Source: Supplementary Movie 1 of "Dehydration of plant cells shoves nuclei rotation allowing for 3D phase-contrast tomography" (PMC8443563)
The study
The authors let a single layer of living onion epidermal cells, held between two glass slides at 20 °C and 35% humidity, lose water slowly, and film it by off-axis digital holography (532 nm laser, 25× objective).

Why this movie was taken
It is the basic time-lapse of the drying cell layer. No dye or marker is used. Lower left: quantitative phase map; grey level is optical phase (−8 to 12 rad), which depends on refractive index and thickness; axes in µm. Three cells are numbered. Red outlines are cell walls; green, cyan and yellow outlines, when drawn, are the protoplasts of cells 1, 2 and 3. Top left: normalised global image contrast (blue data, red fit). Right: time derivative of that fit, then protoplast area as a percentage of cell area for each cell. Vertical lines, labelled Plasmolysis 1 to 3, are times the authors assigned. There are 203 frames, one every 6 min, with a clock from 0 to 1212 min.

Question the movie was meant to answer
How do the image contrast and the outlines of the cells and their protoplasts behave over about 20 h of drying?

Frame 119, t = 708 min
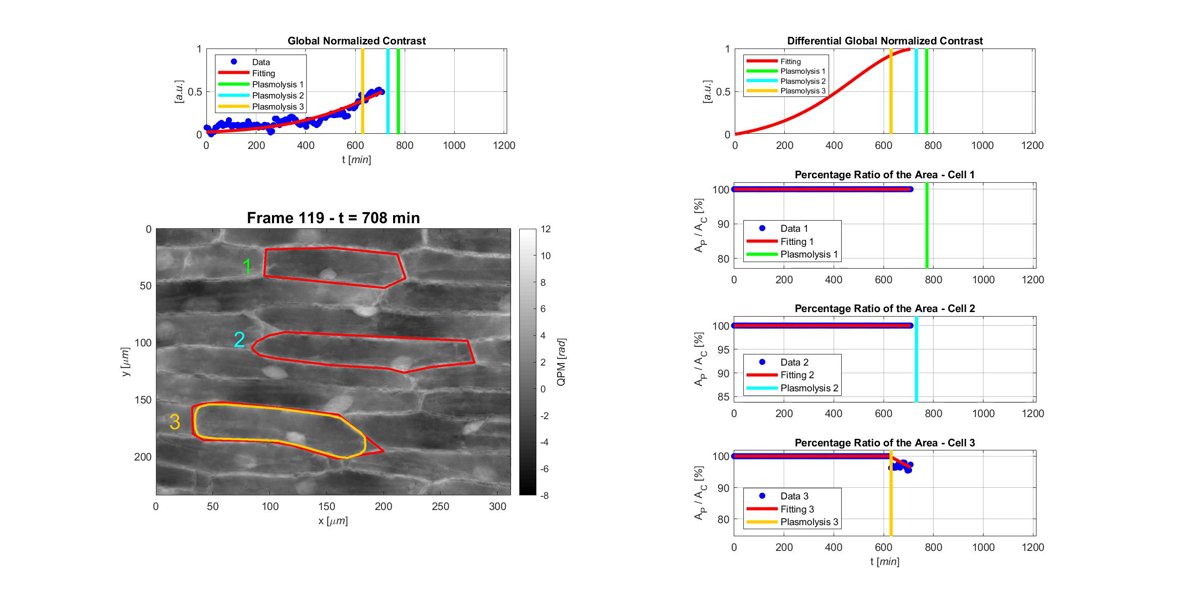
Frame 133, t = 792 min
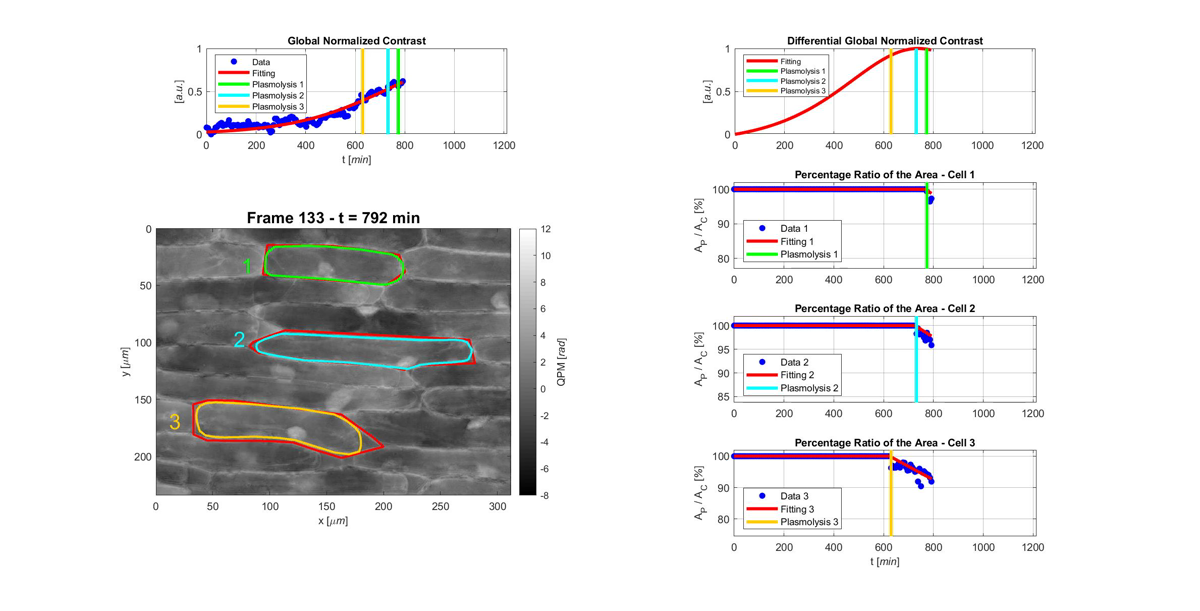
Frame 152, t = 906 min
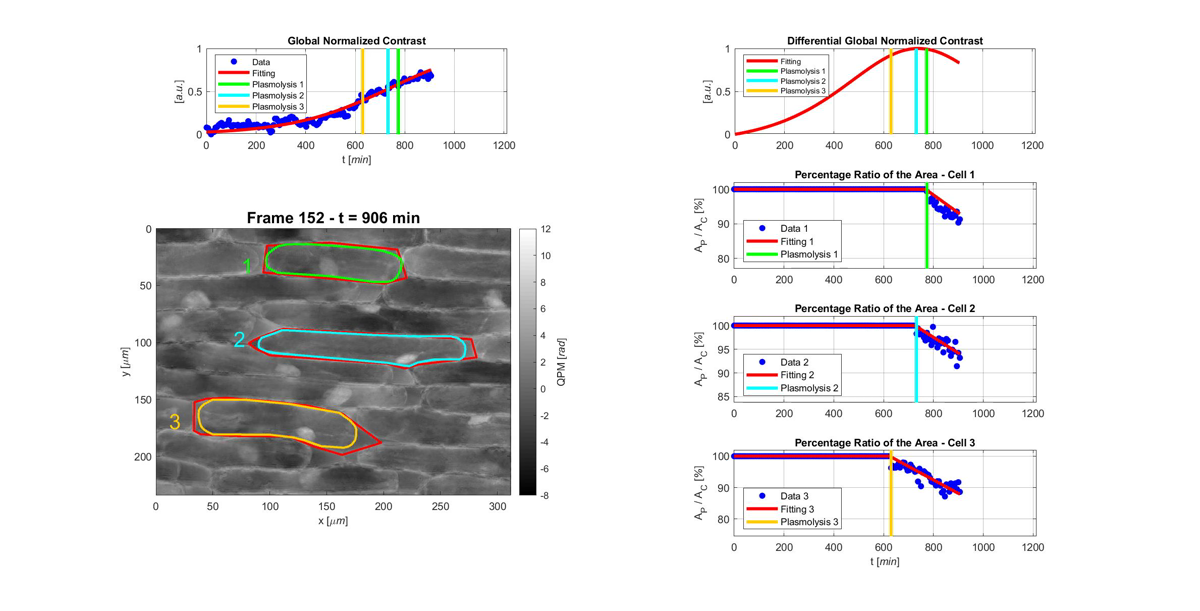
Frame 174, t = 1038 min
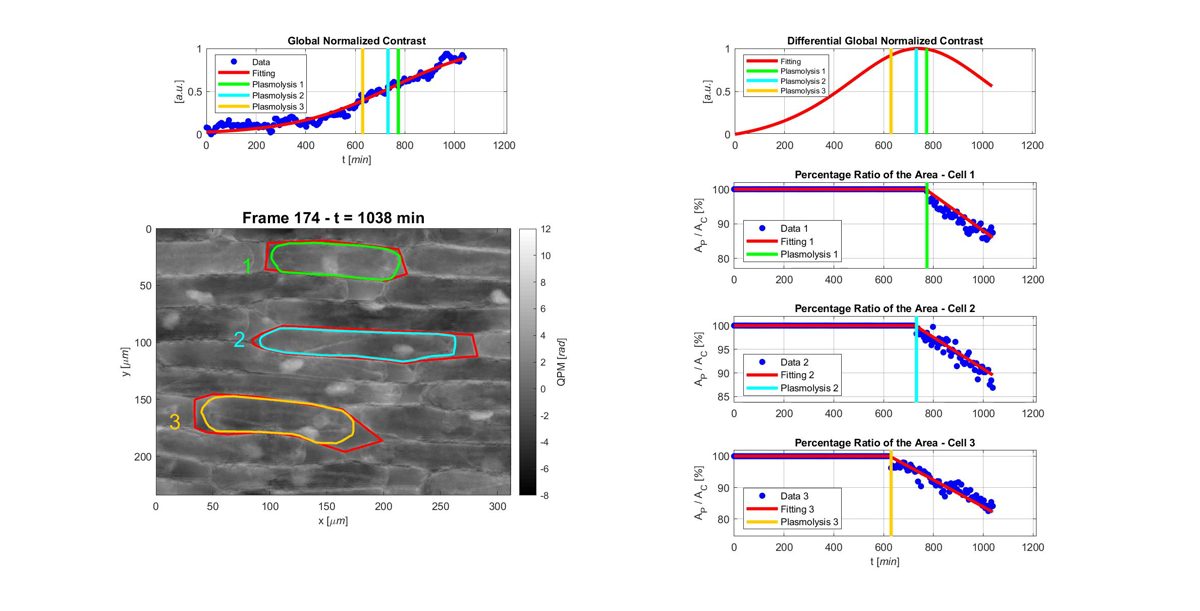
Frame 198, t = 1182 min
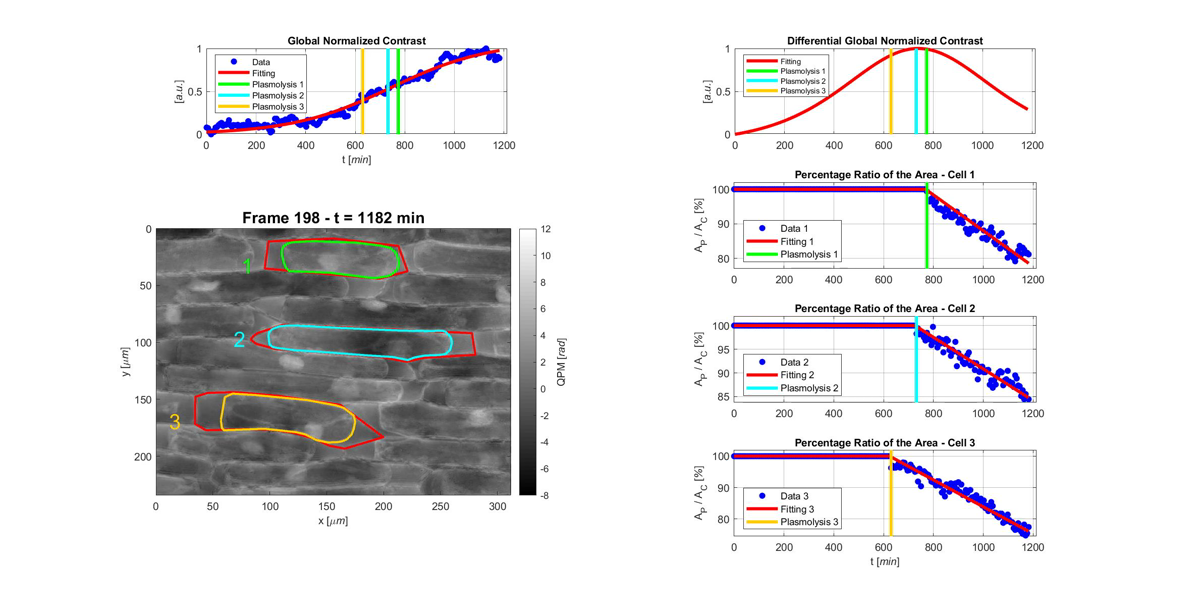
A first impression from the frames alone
The end that retreats may be set by tissue direction, not by each cell's shape: pole-B gaps grow first, then all three cells retreat from pole A. In the drawn outlines, cells 2 and 3 first lose most at pole B, although that is a blunt end in cell 2 and a tapered tip in cell 3. Rough readings of the gaps from 930 to 1140 to 1212 min are: pole A about 3 to 10 to 16 µm (cell 1), 6 to 11 to 21 µm (cell 2) and 5 to 18 to 26 µm (cell 3); pole-B gaps level off or narrow after 1140 min. The notes named ends by shape and so missed this shared direction. Random local wall adhesion would not be expected to choose the same pole in three cells, so a tissue-scale cue is plausible: a drying or solute gradient, flow of wall-space liquid, or a built-in polarity of adhesion along the cell file. Three cells could still agree by chance.

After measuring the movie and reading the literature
Drying onion cells slide together late
In one drying onion cell layer, every shrunken cell end that could be followed (21 of 21) slid toward the same side of the picture in the last hour or so, while the six cell walls checked stayed nearly still, and many ends that had first pulled away turned back.

First, what is missing. There is one tissue piece and one recording; no other movie tests the effect. The strip's position relative to the slide edge and to gravity is unknown. My membrane tracks used hand-placed, non-blind guides.

As a plant cell dries past loss of turgor, its protoplast peels from the wall. The paper follows the area of this retreat. The first reader noticed that the retreating end seemed to follow a shared direction in three outlined cells.

The outlines agree with the reader's numbers. After about 1140 min the left gap grows and the right gap narrows in 3 of 3 cells. The earlier lead of the right gap holds in 2 of 3; cell 1 is even.

Unlabelled cells show that this is not a habit of the person drawing. Kymographs of the raw phase image make their membranes plain. Eight of eight right ends retreat left, turn at 1038-1128 min and return; seven of seven left ends move right late on. With the outlined cells, that is 21 of 21 ends. Six of six end walls move less than 3 µm. With all drawn lines masked and no tracking, right-moving texture outweighs left-moving 71 to 1 in the last hour, against 0.44 before the switch.

Several checks were weaker. A tracker given no guide recovered the walls and most right ends, but only one of seven left ends at all settings, and disagreed for two right ends. The early bias is weak in the masked test. So the late slide is firm; the early choice of end is probable, supported also by 2 of 2 walls tracked on both sides.

The cause is inferred. Cells lower in the field detach earlier and return further (11 cells), which suggests uneven drying, and liquid or pressure moving in the wall space is my best explanation at about even odds. But that gradient is across the cells, not along them; turning time shows no gradient; nuclei move less than most ends, and one drifts the other way. Firmer attachment at left ends explains the early phase, but not the return of right ends. Gravity is not excluded.

I found no mention of direction or reversal in the paper's text passages, figures 1-5 and 7, or supplement. Withdrawal from one end is known in hypocotyl, and symmetric convex ends are the usual description. The coordinated turn-round was not found, in a limited collection. Filming rotated strips would decide.

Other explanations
1. Left ends held more firmly at first, then released: about 25%. For: right end further out at 2 of 2 shared walls and in 2 of 3 outlined cells. Against: release alone does not push right ends back; needs recoil or another push.

2. Gravity or tilt along x: about 12%. Orientation not given, so untested. For: one direction across the field. Against: a constant rightward pull should open left gaps first, unless left ends are also pinned; nuclei do not lead.

3. Shear or relaxation of strip or slides: about 8%. For: tissue drifts upward in y. Against: walls stay put in x in 6 of 6.

4. Drawing, refocus or tracking artefact for the late slide: about 4%. Against: unlabelled membranes are visible by eye and the masked test gives 71:1. For: waypoints were not blind and the unaided tracker recovers few left ends.

5. Chance or each cell's own shape: about 1%. 21 of 21 ends of mixed shape agree; ends share one tissue, so they are not independent replicates of the cue.

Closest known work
Nearest opened:
- PMC5853952 (passages): mentions 'apically plasmolyzing cells' with an actin cap, in hypocotyl. Withdrawal from one end is thus known; no shared field direction or reversal in the passages read.
- PMC4844282 (passages): convex plasmolysis with symmetrical ends, in mannitol or sorbitol.
- PMC12131956 (passages): partial epidermal plasmolysis in drying leaves, static sections.
- PMC8443563 (source, passages): same cells, area only.

Abstracts only: PMC7284614, PMC7238208.

Left as new: the coordinated late slide and turn-round of all followed ends in one field. Ten searches found no report; older onion plasmolysis papers are mostly outside this collection, so absence is weak evidence.

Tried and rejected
- Free ridge tracker: failed.
- One-frame-anchored tracker without waypoints: walls 6 of 6; right ends 5 of 8 late at all settings; left ends 1 of 7; partial support only.
- Panel registration, plain and masked: blind to the known y drift when masked; dropped as a control.
- Local contrast as a sign of a water event: no clear step (3.16 to 3.26).
- Repeated frames: none (minimum frame difference 6.1 grey levels).
- Cell 3 half-cell gap areas: several mis-segmented; tip gaps used.
- Nuclei before frame 165: one track jumped; frames 185-203 only.
- Travelling switch front: no significant gradient, not claimed.

